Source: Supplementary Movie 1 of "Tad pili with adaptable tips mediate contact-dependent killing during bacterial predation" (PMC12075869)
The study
The authors study how the soil bacterium Myxococcus xanthus, which kills other bacteria by contact, uses its Kil system, a set of proteins resembling a Tad pilus machine. They combine gene deletions, predation assays, live microscopy and structure prediction.

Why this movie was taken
It follows KilP, a small protein with the sequence features of a pilin, in living predators mixed with Escherichia coli prey. The Myxococcus strain is motile and wild type, with an extra, constitutively expressed copy of KilP carrying a cysteine (A96C). Green is AlexaFluor-488 maleimide, a dye that reacts with cysteines; it was added before imaging and the excess washed off. The prey was not given this dye, so it may not be visible in green-only frames. Cells lie on a 1.5% agar pad of starvation medium at 24 °C, imaged with a 100x objective, typically every 30 s. The printed clock runs from 00:00 to 26:00 min. No scale bar is seen in the two frames checked; whether phase-contrast views appear in between is unknown.

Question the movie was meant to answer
Where is the labelled KilP signal on the predator, does its distribution or shape change over time, and how does any change relate to cell movement and to prey?

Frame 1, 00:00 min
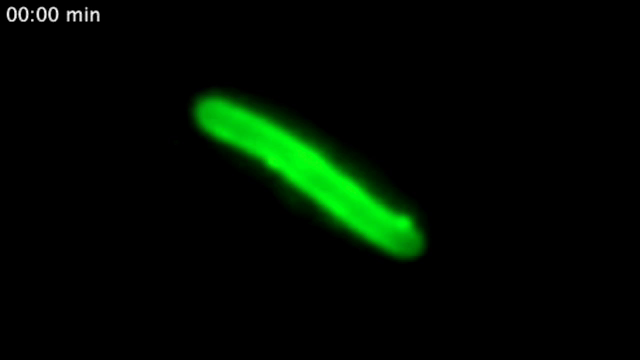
Myxococcus xanthus is a gliding soil predator that kills other bacteria on contact, and in this predator the Kil proteins form a machine resembling a Tad pilus apparatus. In Tad systems elsewhere, pilin subunits wait in the inner membrane until an ATPase-driven platform assembles them into a fibre that passes through an outer-membrane channel. KilP looks like such a pilin. Its added cysteine lets a maleimide dye tag it, and since excess dye was washed off, the movie mostly follows molecules tagged beforehand. The experiment asks whether KilP stays over the cell, gathers at particular sites or forms fibres, and whether that follows movement or prey contact.

At the start, one rod-shaped predator carries label along its whole length, stronger along both flanks than down the midline, as expected for an envelope pool. That pool could be KilP in the inner membrane, KilP at the surface, or other cysteine-bearing envelope proteins; this frame cannot separate them. Two small foci stand out, one beside a pole and one on the opposite flank nearer mid-cell. They may be local KilP clusters, but could be clumped label. No fibre extends from the cell. Unlabelled E. coli would be invisible here, so prey contact is unknown, and one frame cannot show which pole leads.

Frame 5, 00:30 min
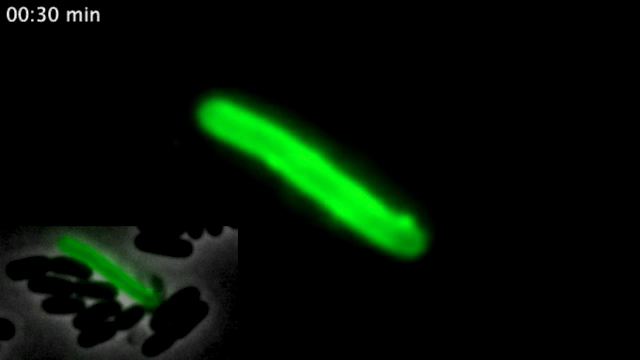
The predator is probably paused among its prey: it shifts only slightly toward the pole with the persistent focus over 30 s, too little to call directed gliding. The phase view now added supplies what the first note lacked, showing dense E. coli rods along one flank and closely facing that pole. Beside the same pole lies a smaller, curved body with a still-dark core, probably a small or partly shrunken E. coli that has not yet emptied.

KilP label still covers the whole envelope. The polar focus sits where the predator meets this curved body. The flank focus nearer mid-cell is weaker but still there, where the end of an E. coli rod meets the predator. Both clusters thus lie at prey contacts, as in other work where Kil proteins gather at contact sites and the predator pauses (PMC8460266). Both were present from the start, however, so recruitment by contact is not shown. No fibre is visible.

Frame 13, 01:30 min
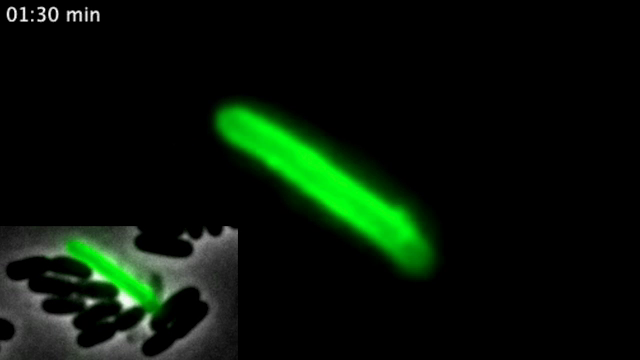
The predator is creeping forward past KilP clusters that stay with the prey. Both poles move the same way, by about 4 to 7 per cent of the cell length in a minute, the leading pole toward the facing E. coli, and the bend along the body straightens. "Paused" in the last note was therefore too strong: this is slow gliding, perhaps hindered by prey contact.

The polar focus lags beside the curved prey while the tip extends past it, so it now lies farther back along the cell as a weaker shoulder. The flank focus shifts even less, holding its place at the end of the E. coli rod as the predator's body slides forward. Two clusters left behind in this way argue for anchoring at prey contacts, although gliding adhesion sites also stay fixed while a cell moves, and labelled material stuck to prey could too. The tip beyond the polar focus looks dim, from less label or from tilting out of focus against prey. The curved prey may be starting to pale, but the phase view is still brightening, so this is uncertain. The other prey stay dark, and no fibre is visible.

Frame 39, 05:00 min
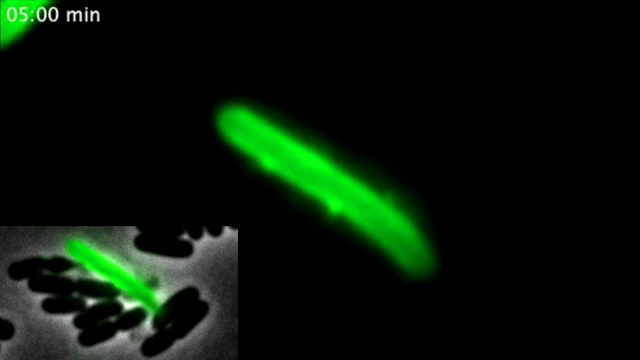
The predator has nearly stopped and is now probably attacking E. coli along its flank, with KilP concentrated at each contact. After about 02:00 its poles barely shift. The flank focus that was present from the start is now nearer the rear pole, because the cell slid past it; it bulges most strongly at 03:00 to 03:30, then shrinks without disappearing. A second flank focus appears nearer mid-cell at 02:30 and projects slightly beyond the cell outline at 05:00. Each lies where the end of a prey rod meets the predator.

The two older contacts show prey damage. The curved prey beside the leading pole collapses to a pale stub by 02:30, as the KilP focus touching it fades to a faint bump. At the rear focus, the prey keeps its outline until 03:00, then its dark body begins to pull back from the contact by 03:30, and by 05:00 the dark area of that prey and its end-to-end neighbour is down by about a fifth. That looks like plasmolysis, the cytoplasm shrinking inside the envelope, and in other work contraction seen in phase contrast accompanies contact killing (PMC8460266). The prey at the second focus remains dark and full-sized. Local Kil assembly followed by prey damage fits this order, though cause is inferred; the foci could also be membrane bulges or trapped label. No extended fibre is resolved.

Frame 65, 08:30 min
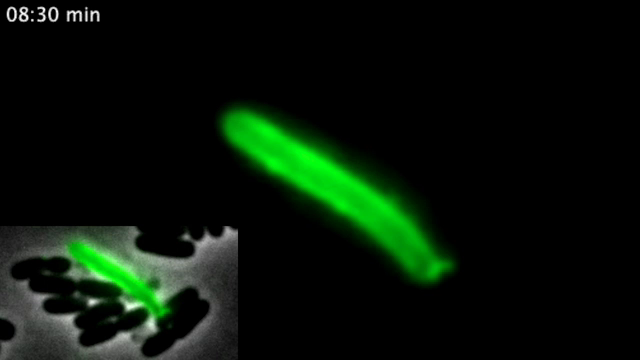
The predator now gathers KilP at its leading pole too, and extends it out toward the facing E. coli. A compact focus appears at the pole by 06:30, and by 07:30 it carries a thin projection, a little over half a cell width long, lying over the prey. By 08:00 the projection is only about half that length, and at 08:30 it is a blunt stub on a bright focus. This is the first fibre-like structure, and extension within 30 s followed by shortening is what Kil polymerising and then withdrawing pre-labelled pilin would give. A membrane tube or vesicles carrying label could look the same.

The predator barely moves relative to its prey throughout, while another labelled cell leaves the field. Both flank clusters persist as small foci at their prey contacts, so polar assembly is added to them. The prey at the rear contact keeps shrinking away from the predator. The prey at the mid-cell contact and the prey facing the pole both stay dark. KilP gathering therefore need not bring prompt lysis, which weakens a simple reading of the sequence proposed in the last note. The pole's sharper outline suggests its earlier dimness was partly tilt out of focus.

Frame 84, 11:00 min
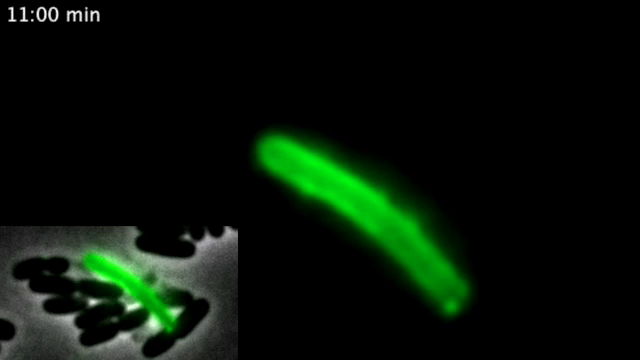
The predator breaks off several Kil contacts as it glides on, and the E. coli at its leading pole begins to lose its contents. At 09:00 label splays from both sides of that pole, but by 09:30 both projections have gone, leaving a compact focus beside the tip. Loss within 30 s fits retraction or breakdown of a Kil fibre; collapsing membrane tubes or a shift in focus remain possible.

As they disappear the pole advances, with most of the glide between 09:00 and 10:00, about a sixth of a cell length overall. The mid-cell cluster, held at its prey since 02:30, is lost in the same 30 s. The rear cluster instead comes away from its prey and rides forward with the cell as a shoulder. Loss of prey-held clusters as movement resumes matches Kil protein clusters elsewhere, which disperse as motility restarts (PMC8460266), though which drives the other is unresolved.

The pole pushes between the previously facing prey and its neighbour. That prey is narrower by 10:30 yet still dark, and its near end turns patchy and pale by 11:00, evidence that contents are escaping. Its neighbour stays dark. Polar KilP thus precedes visible damage by at least three minutes, although secreted enzymes may contribute. KilP clusters reappear at the pole's edge, and at 11:00 one sits at the tip next to the neighbouring prey, perhaps starting a new contact.

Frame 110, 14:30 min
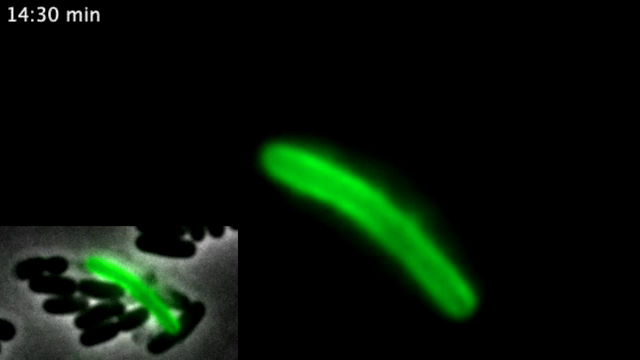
The predator probably completes one brief Kil assembly cycle at its leading pole, against the next E. coli, while its previous victim goes on emptying. The KilP focus seen at 11:00 lengthens by 11:30 into a short projection over that prey, then shrinks to a compact spot by 12:00. The spot fades more slowly, is barely distinguishable by 13:00, and the pole is smooth by 14:00. Fast shortening followed by slower loss of the basal focus fits retraction of a Kil fibre, with pilins then spreading back into the envelope pool. Shedding, or a membrane tube collapsing, could look similar.

The cell creeps forward by only a few per cent of its length, so this cycle needs no substantial glide. The prey that faced the earlier polar projection keeps losing dark material from its near end, most of it by 13:00, and is left as a short, patchy remnant against the predator's flank. No KilP focus is evident on that flank now, so emptying outlasts the visible structure. The E. coli under the new projection keeps its width where it is clear of the predator and stays dark. Three minutes after the projection there is no clear lysis, so a short-lived KilP structure need not mean a prompt kill.

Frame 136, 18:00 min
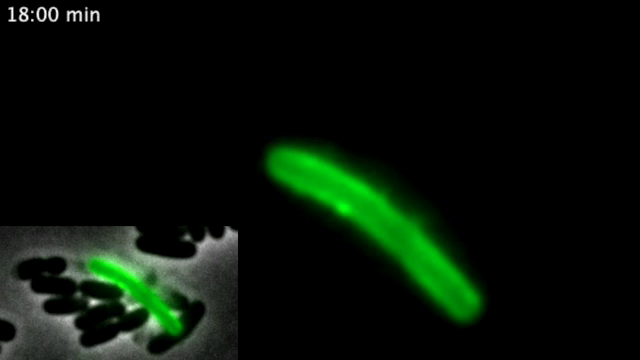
The predator has probably started a new Kil assembly on its flank, at the end of the same E. coli rod that held its mid-cell cluster until about 09:00. Since then the cell has glided forward by nearly a quarter of its length, so a different stretch of its flank, now in the rear half, touches that prey. A KilP site that recurs at the prey rather than at one place on the predator suggests that contact sets where Kil assembles. KilP is only slightly raised here at 15:00, forms a distinct focus by 15:30 and is still compact at 18:00. Label elsewhere dims a little, probably by bleaching, so the focus reflects local gathering of pre-tagged protein, most simply pilins drawn from the envelope pool. It bulges barely past the cell edge and no fibre is resolved. It could be a short or stalled Kil fibre, a base without one, or a labelled membrane bleb.

The cell creeps forward about two per cent of its length, mostly before 16:00, then almost stops, while the focus holds its place beside the prey. Unlike the short-lived polar structure, this cluster lasts over two minutes, yet the touching prey and the intact prey at the smooth leading pole stay dark, without visible lysis.

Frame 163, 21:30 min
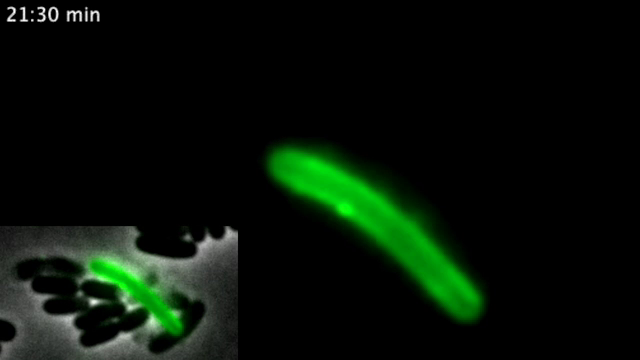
The predator holds one KilP assembly at the flank contact, now for about six minutes (15:30 to 21:30), so this cluster long outlasts the polar projections. The cell barely moves, and the focus stays at the end of the touching E. coli, slightly rounder but without a resolved fibre. A stable Kil base, or a fibre too short to resolve, would look like this; a trapped labelled bleb remains possible. The leading pole stays smooth. The touching prey's contact end begins to pale and draw back from about 19:30 and is clearly withdrawn by 21:30, perhaps early plasmolysis, though most of that cell is still dark.

Beyond the rear pole, the prey that touched the early rear KilP cluster finally gives way. The dark area of this prey and its neighbour has shrunk slowly since 03:30, by over a third at 18:30. Between 20:00 and 20:30 the dark region abruptly spreads back toward the predator and turns patchy and paler, probably as the inner membrane fails and contents spill into the old envelope outline. No KilP focus marks that pole now, but one did when the shrinkage began. Visible collapse can therefore lag a Kil contact by about 17 minutes, with secreted enzymes as possible helpers, so where KilP sits now need not show which prey will lyse next.

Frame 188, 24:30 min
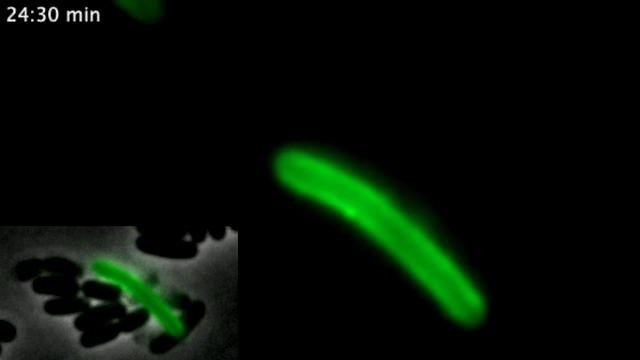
The predator is probably dismantling its long-lived flank Kil assembly during a slow creep. The KilP focus stays prominent until 23:00, about seven and a half minutes after it formed, then drops sharply by 23:30. By 24:30 only a small spot remains, nearly flush with the cell edge. The simplest reading is that clustered pilins spread back into the envelope pool, although a shift in focus or shedding of a labelled bleb could contribute; bleaching alone would not dim the focus so selectively.

Both poles advance by about two per cent of the cell length, spread over the whole interval rather than starting when the focus fades, so the creep gives no clear order between disassembly and release. The weakened focus shifts forward roughly with the cell, so it may no longer be firmly held by the prey.

The touching E. coli changes at its contact end. The pale, withdrawn zone there is widest at 22:00, then darkens back to nearly its former outline by 23:30, as the KilP focus drops. The cell may be recovering from mild plasmolysis, or its contents may be refilling a damaged envelope; a small tilt of that end is also possible. It remains dark overall, so even a long-lived KilP cluster need not bring prompt complete lysis. The leading pole stays smooth, and another labelled cell enters the field.

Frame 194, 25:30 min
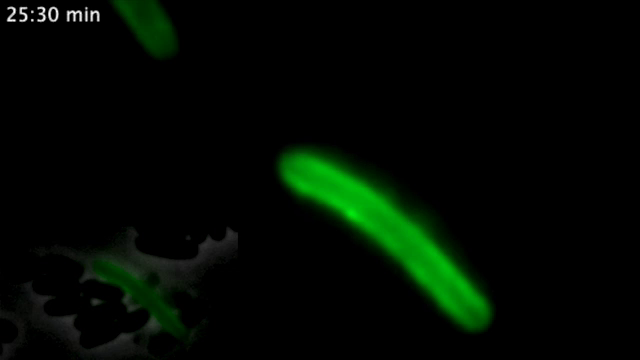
The predator keeps a remnant of its flank Kil assembly while it continues to creep. Both poles advance by roughly two to three per cent of the cell length, but the small KilP spot shifts less and so slips slightly rearward along the cell. That again favours a loose hold at the prey contact, so the last note was probably too quick to weaken anchoring, although the difference is near the limit of what can be measured. The spot has not faded further since 24:30, so disassembly seems to have stalled, leaving perhaps a Kil base or residual cluster. No fibre is resolved and the leading pole stays smooth.

The second labelled cell glides further into the field, several times faster than this one. Its visible front carries even label without a focus, so KilP clustering is not needed for gliding. Prey contact may be what slows the first cell. The touching E. coli keeps its outline, but the phase view is fading out, so late lysis cannot be judged.

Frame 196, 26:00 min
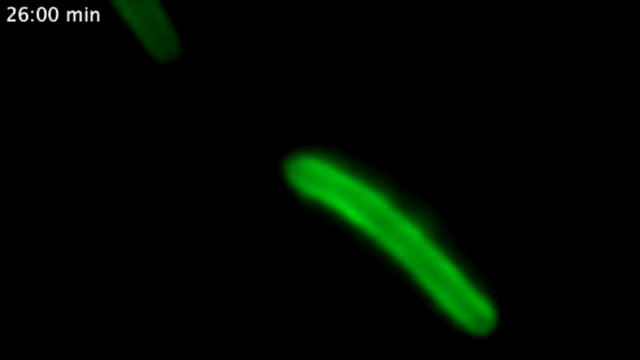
The predator finishes clearing its flank Kil assembly as its creep quickens. The small KilP spot still distinct at 25:30 no longer stands out at 26:00, leaving the label along that edge nearly even, so the stall suggested in the last note was only a pause. Pre-tagged pilins have most simply spread back into the envelope pool. A shift in focus or release of a small labelled bleb could also remove so faint a spot, and the return of label to the pool is not itself visible. Both poles advance between two and three per cent of the cell length in these 30 s, nearly twice the previous pace, with the leading pole still smooth and without a fibre. Loss of the cluster again accompanies movement, as when the mid-cell cluster was lost around 09:30, but which drives the other is unresolved.

The second predator now moves about as slowly as the first, so its earlier speed is weak evidence that prey contact was holding the first cell back. With the phase view gone, the fate of the touching E. coli remains unknown.

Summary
Myxococcus kills on contact, and KilP probably serves as a pilin of its Tad-like Kil machine. One predator carried label throughout its envelope and repeatedly gathered it at E. coli contacts while creeping or stopped. Two foci, one beside the leading pole and one on a flank, were present at 00:00 and stayed at prey while the cell slid forward. The small prey at the pole collapsed by 02:30 as its focus faded. The prey at the flank focus began to shrink away by 03:30, when that focus bulged most. A second flank focus lasted from 02:30 to about 09:00. A polar focus at 06:30 sent out a projection, longest at 07:30 and gone by 09:30. The cell glided forward between 09:00 and 10:00, and the prey that had faced the pole paled from 11:00. A smaller polar cycle ran from 11:00 to 14:00. A flank cluster lasted from 15:30 to 23:00 at the same prey end as the second focus, dropped sharply by 23:30 and was no longer distinct at 26:00. This fits a Kil machine that assembles at prey and then comes apart, though fibre identity and retraction are inferred.

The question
The movie answers partly. Labelled KilP covers the whole envelope and also gathers into changing foci where prey touch the flank (05:00, 21:30) or lie at the leading pole. Projections are clear only at that pole (07:30 to 09:00 and 11:30) and are temporary. Clusters mostly accompany stops or slow creeping, and their loss came with movement around 09:30 and 26:00, but order is unresolved. This agrees with other Kil proteins, whose clusters form at contacts, accompany pauses and disperse as movement resumes (PMC8460266). Three prey at KilP contacts shrank or paled, after very different delays; a fourth stayed mostly dark. In Caulobacter, external maleimide dye reaches only exposed pilins, which carry label back into the membrane on retraction (PMC6581867). The envelope-wide label could therefore record earlier cycles, or other labelled surface proteins. With one main predator and no unmodified-KilP or Kil-deletion control here, the movie cannot prove fibres, retraction or cause of death.

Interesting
First, the prey, not a fixed place on the predator, seems to set where KilP gathers. Early foci stayed at prey as the cell slid by, and the 15:30 cluster formed at the same prey end as the earlier one, although the cell had advanced nearly a quarter of its length. Confidence is moderate, from one cell. Moving prey with an optical trap while tracking KilP would test it.

Second, prey damage can long outlast the KilP contact. The prey at the rear flank focus shrank from 03:30, then abruptly turned patchy and spread back at 20:00 to 20:30, with no focus there by then. Elsewhere killing follows Kil assembly within about two minutes (PMC8460266), so early shrinkage may mark the hit and the late change the final collapse. Confidence in the sequence is moderate to high, in its cause low. A prey permeability dye with full contact histories would test it.

Third, cluster lifetime varied: the first polar projection was gone within about two minutes, whereas flank foci lasted over six without a resolved fibre. Polar assemblies may extend and retract while some flank assemblies stall. Confidence is low to moderate, from few events. Dual labelling of KilP and a Kil base protein, in wild type and ATPase mutants, would test this.

